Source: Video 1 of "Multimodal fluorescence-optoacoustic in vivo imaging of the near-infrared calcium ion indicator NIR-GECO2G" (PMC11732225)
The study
The authors image the calcium indicator NIR-GECO2G in living, anaesthetised mice with widefield fluorescence and functional optoacoustic neuro-tomography (FONT: light pulses in, ultrasound out). Virus carrying the indicator under a neuronal promoter was injected into the cortex. The indicator needs biliverdin as chromophore, and its fluorescence falls when calcium rises.

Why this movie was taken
It belongs to the multispectral FONT experiments, done 14 days after injection with the scalp removed. The mouse is Blvra-/-, lacking the enzyme that converts biliverdin to bilirubin. Pulses at 20 Hz cycle through eight wavelengths (670-850 nm), and the signal is unmixed into components. Single panel, maximal intensity projection of each volume: red = blood (oxy- plus deoxyhaemoglobin), green = NIR-GECO2G component. In similar views the paper labels the superior sagittal sinus (midline) and transverse sinuses. Printed clock 0 to 76 s, 20 frames, about 4 s apart if evenly spaced; no scale bar. Right-hindpaw shocks every 10 s were part of these experiments; whether they occur in this clip is not stated.

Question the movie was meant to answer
Where do the blood and NIR-GECO2G components appear, and how does each behave over time under the laser illumination?

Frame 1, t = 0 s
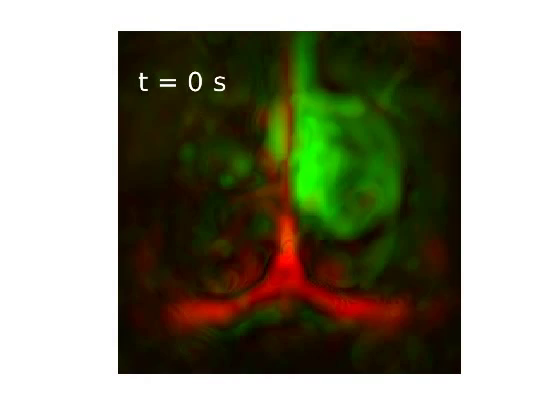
Cortical neurons in one hemisphere are making NIR-GECO2G, while the large venous sinuses that drain the brain supply the blood signal. The indicator protein binds biliverdin, which gives it near-infrared absorption; in this Blvra-/- mouse biliverdin is not reduced to bilirubin, so more should be available to fill the protein. Absorbed light becomes heat and then ultrasound, so this signal reports absorbing indicator rather than its fluorescence. Calcium could alter that absorption, but light can also bleach the chromophore, and the recording tests how stable each component is under repeated pulses.

At the start, the NIR-GECO2G component fills a broad, sharply one-sided territory, strongest beside the midline and weaker laterally, as expected from a local viral injection with uneven spread, expression or light delivery. Haemoglobin marks the superior sagittal sinus running back to its junction with the two transverse sinuses; it is strongest in the sinus just ahead of that confluence and only about half as strong farther forward. A narrow indicator band runs forward just beside the sinus on the injected side, and a smaller patch lies across the sinus. These could reflect viral spread or labelled axons, but the patch's mixed signal also allows overlap in projection or imperfect unmixing. The faint contralateral spots are too weak to assign. One frame cannot reveal calcium activity or bleaching; it sets the baseline.

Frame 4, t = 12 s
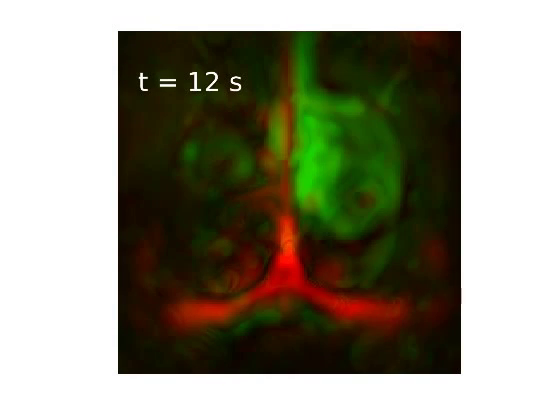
The neurons' NIR-GECO2G is losing absorption while haemoglobin in the sinuses is not. The indicator component beside the midline falls by about a fifth from 0 to 12 s, most of all between 8 and 12 s, and the lateral cortex by about a seventh, with the outline kept. The superior sagittal sinus and confluence stay as strong, so weaker laser output or poorer acoustic coupling is unlikely, since either should dim blood too.

Photobleaching is the likeliest cause: about 240 pulses have arrived, and some probably damaged bound biliverdin faster than neurons could replace the holoprotein. In cultured neurons NIR-GECO variants bleach about four times faster than the related protein miRFP720, and their makers expected this to matter for photoacoustic imaging (PMC7723245). A calcium rise could also change absorption, but a brief response should recover, and this loss is progressive and widespread; 4 s sampling could still hide short transients.

Within the lateral part of the territory, a small blood-rich spot stands out more by 12 s because the indicator component around and over it fades while its blood component stays level, so it is probably a vessel being unmasked rather than new blood inflow.

The contralateral cortex does not follow the bleaching pattern. One faint spot is largely lost by 4 s, while another, farther from the midline, brightens by about a third. Bleaching cannot produce a gain, so that spot's identity is uncertain; imperfect unmixing is the simplest guess.

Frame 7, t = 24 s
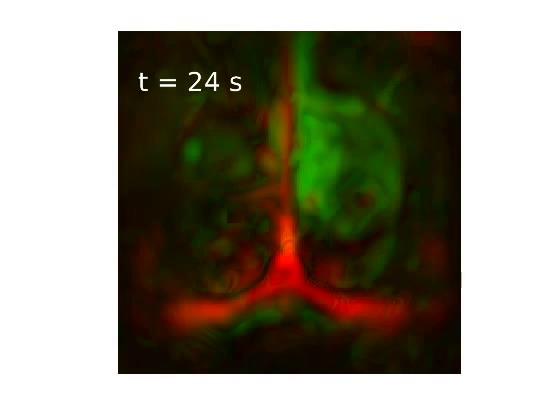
The neurons' NIR-GECO2G keeps losing absorption with no recovery, as expected from cumulative bleaching of its biliverdin after about 480 pulses. From 12 to 24 s the strong part beside the midline loses about another fifth and the weaker lateral cortex nearly as large a share, so the whole injected territory bleaches together and keeps its outline. Haemoglobin in the sagittal and transverse sinuses stays steady, probably because circulation renews it and it tolerates these pulses better.

The mixed patch beside the sinus loses its indicator share while its blood component is unchanged, so it now looks more blood-like. This favours fading indicator overlapping a vessel, though crosstalk remains possible.

One contralateral spot goes the other way: its indicator component keeps rising and by 24 s is about half as strong again as at the start. A bleaching absorber cannot do this. Small errors in dividing weak absorption between blood and indicator, or a local change in blood oxygenation, are more likely than neurons gaining indicator within seconds; a calcium-driven change in absorption is possible but untested. In the injected territory no calcium response can be separated from the decline.

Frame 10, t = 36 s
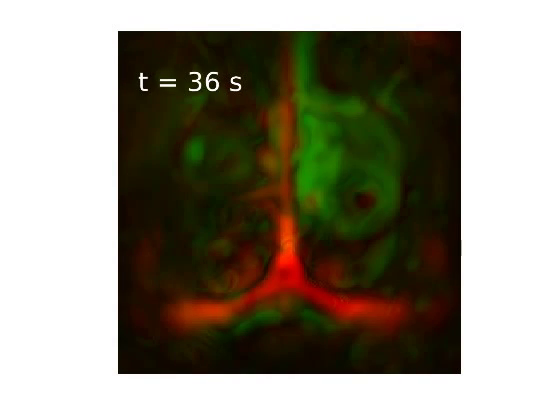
The neurons' NIR-GECO2G goes on losing absorption, more slowly over these 12 s. The strong territory beside the midline drops by about 15% and still shows its outline, as expected if each pulse bleaches some of the remaining biliverdin-bound protein, with about 720 pulses now delivered. Haemoglobin in the sagittal and transverse sinuses holds steady, so the loss still belongs to the indicator rather than to light delivery.

The small lateral spot darkens because its indicator component falls by about two thirds, to the level of unlabelled tissue, while its blood component stays nearly constant and above that of the cortex around it. This still fits a vessel, now seen with almost no indicator over it. The indicator there is lost faster than in the neighbouring cortex, which bleaching alone does not explain; unmixing beside a blood absorber, or a real gap in expression such as the injection track, could add to it.

The contralateral spot stops rising and holds its level. The forward band beside the midline fades by about a tenth, somewhat less than the strong territory, so it may receive less light or contain another absorber. No transient stands out as a calcium response.

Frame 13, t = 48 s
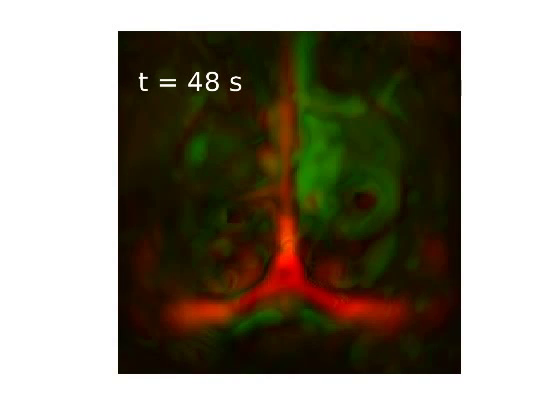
The neurons' NIR-GECO2G is now losing absorption only slowly. From 36 to 48 s the strong territory beside the midline and the paler lateral cortex each drop by about a tenth and keep their outline; the absolute medial loss is about a quarter of that in the first 12 s. If each pulse destroys a roughly fixed fraction of the intact biliverdin-bound protein, the absolute loss should shrink as that pool empties, after about 960 pulses. What remains may also include indicator in deeper or dimmer tissue, which bleaches more slowly, or a stable absorber assigned to the same component. Fresh biliverdin binding could offset some loss, but nothing here shows it.

Haemoglobin in the sagittal sinus and confluence stays steady. The small indicator share within the sagittal and transverse sinuses dips at 44 s and recovers by 48 s without a matching change in blood, so this is probably a shared unmixing fluctuation rather than a change in blood volume. The lateral core stays put, empty of indicator but with its blood component intact.

In the contralateral cortex, the spot that had brightened begins to fade by 48 s, while a faint patch farther back starts to strengthen. No calcium transient stands out from the slow decline of the injected territory.

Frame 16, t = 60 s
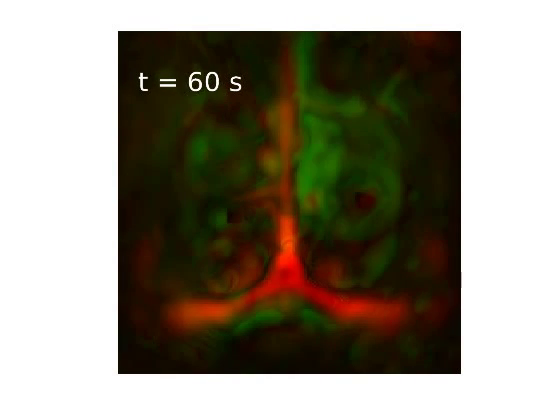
The neurons' NIR-GECO2G is in its slow phase of loss but has not stopped: after about 1,200 pulses, the strong territory beside the midline drops by about a tenth from 48 to 60 s, mostly in the first 4 s, and the lateral cortex by about as much. This fits bleaching that has already used up much of the vulnerable biliverdin-bound pool, leaving a residue that is slower to bleach or is not indicator at all. Haemoglobin in the sagittal sinus and confluence holds steady.

The contralateral cortex behaves differently. The spot that rose early and then held keeps fading into a more diffuse patch, while the faint indicator-component patch farther back strengthens by about a third. The large mixed patch beside the sinus has stopped fading, and the smaller one behind it varies only as much as it did before. Bleaching alone cannot produce gains. At such weak signal, these opposing changes probably reflect how unmixing divides residual absorption, perhaps with small shifts in local blood oxygenation. Calcium-driven absorption changes are possible, but nothing here identifies them.

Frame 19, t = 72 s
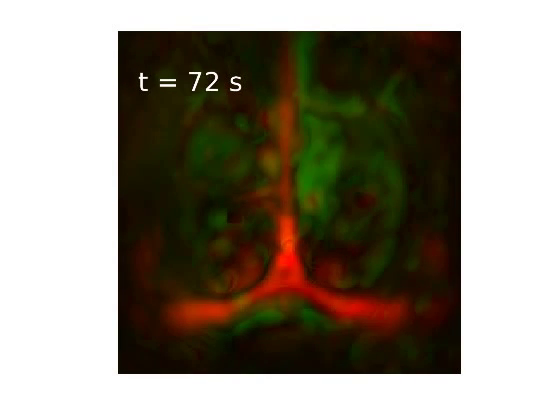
The neurons' NIR-GECO2G keeps declining slowly: after about 1,440 pulses the strong territory beside the midline is about 8% lower than at 60 s and the weaker lateral cortex about 14% lower. The lateral loss is spread over the whole interval rather than one step. Between 64 and 68 s, though, the indicator-bearing rim around the lateral core thins by about a tenth while the core itself gains a little, so the core stands out less. Bleaching does not fill in a core, so unmixing of faint absorption, or the projection switching to another depth, probably contributes. A sustained local calcium change is possible but untested here.

At the same 68 s the venous confluence takes on an indicator share about twice its earlier one, still present at 72 s, while its haemoglobin component is unchanged. Circulating blood should not contain the neuronal protein, so this marks a shift in how the unmixing divides absorption, perhaps prompted by a small change in oxygenation. Its coincidence with the lateral change strengthens the unmixing reading there. Steady haemoglobin in the sagittal sinus and confluence also argues against a general loss of light or coupling.

In the contralateral cortex, the former bright spot drops below its level at the start while a tiny indicator-component spot appears farther forward, again too weak to call neuronal activity.

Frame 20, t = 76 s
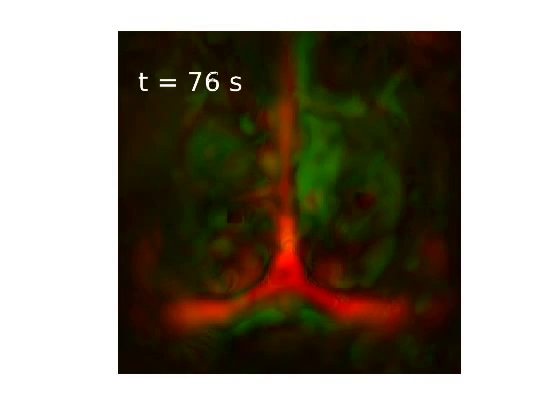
The neurons' NIR-GECO2G barely changes over these last 4 s: the strong territory beside the midline falls by under 2% and the lateral cortex by about 3%, with no recovery that would suggest a brief calcium response ending. The extra indicator share at the venous confluence disappears, so it was a passing shift in unmixing rather than new absorber in the blood.

In the contralateral cortex, the tiny forward spot strengthens by about a third while the old bright spot farther to the side almost merges with its surroundings. Opposite changes at such low signal still point more to unmixing or depth projection than to neurons gaining indicator.

Over the whole clip, about 1,520 pulses have taken roughly 60% of the displayed medial indicator component and somewhat less of the lateral one, quickly at first and then slowly, while haemoglobin in the sagittal sinus and confluence has held or risen by a few per cent. Cumulative damage to bound biliverdin explains this best, with circulation probably helping to renew the blood absorber. Some medial indicator component remains, probably intact protein plus some unrelated absorption. Any calcium response would have to be read against this falling baseline, and none is identifiable here.

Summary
Cortical neurons in one hemisphere make NIR-GECO2G, which absorbs near-infrared light once it binds biliverdin; haemoglobin supplies the blood signal. At 0 s the indicator component fills a one-sided territory, strongest beside the midline, while blood marks the sagittal and transverse sinuses. The medial territory loses about 38% of its displayed signal by 24 s, about 53% by 48 s and about 62% by 76 s; the lateral cortex falls more evenly, by about 56% in all. There is no complete stop and no sudden lateral collapse. Haemoglobin in the sinuses holds or rises by up to about 6%, arguing against a general loss of light or coupling. Cumulative bleaching of bound biliverdin over about 1,520 pulses explains the decline best, with refilling evidently too slow to offset it. In cultured neurons NIR-GECO variants also bleach readily (PMC7723245). Circulation probably helps renew the blood absorber. Some contralateral spots gain indicator component, which bleaching alone cannot explain. No calcium response is identifiable.

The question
The movie answers this clearly for the main structures and partly overall. The NIR-GECO2G component lies mainly in one hemisphere beside the midline, with a narrow band running forward; blood lies in the sagittal and transverse sinuses (0 s). Under illumination the indicator component falls quickly, then slowly (0, 24, 48, 76 s), while blood holds along the whole sagittal sinus, including its forward part. That part looks broader and more blood-rich by 48 s only because the overlapping indicator fades; the width of its blood component changes by about 5% or less. A small lateral spot likewise keeps its blood component while losing its indicator, as expected of an unmasked vessel. The movie does not prove bleaching, because it has no dark recovery or power control, and it cannot assign the weak spots or resolve calcium. Values are display brightness, slightly saturated at 0 s, so the first loss may be underestimated.

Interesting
1. A contralateral spot gains about half its indicator component by 24 s, holds to 44 s, then drops below its starting level by 68 s. Unmixing error or a local oxygenation change is more likely than calcium or new indicator. Confidence is high in the time course, low on cause. Raw spectra at the spot and stimulus timing would help.

2. The forward midline band fades by about 47%, less than the injected cortex. It could be spread virus, axons, less-illuminated tissue or a stable absorber such as unmixed blood. Confidence is moderate on the difference, low on identity. Histology for the indicator, and the same recording in an uninjected Blvra-/- mouse, would separate these.

3. An indicator-component band behind the transverse sinuses brightens by about half over the clip, the transverse sinus on the uninjected side gains indicator share, and the confluence briefly doubles its share at 68 to 72 s before reverting. Blood should not carry the neuronal protein, so this shows the unmixing is imperfect near strong vessels; a real absorber in the band is less likely. Confidence in neuronal origin is low. Check the raw spectra there, change inhaled oxygen to shift haemoglobin, and look for expression histologically.

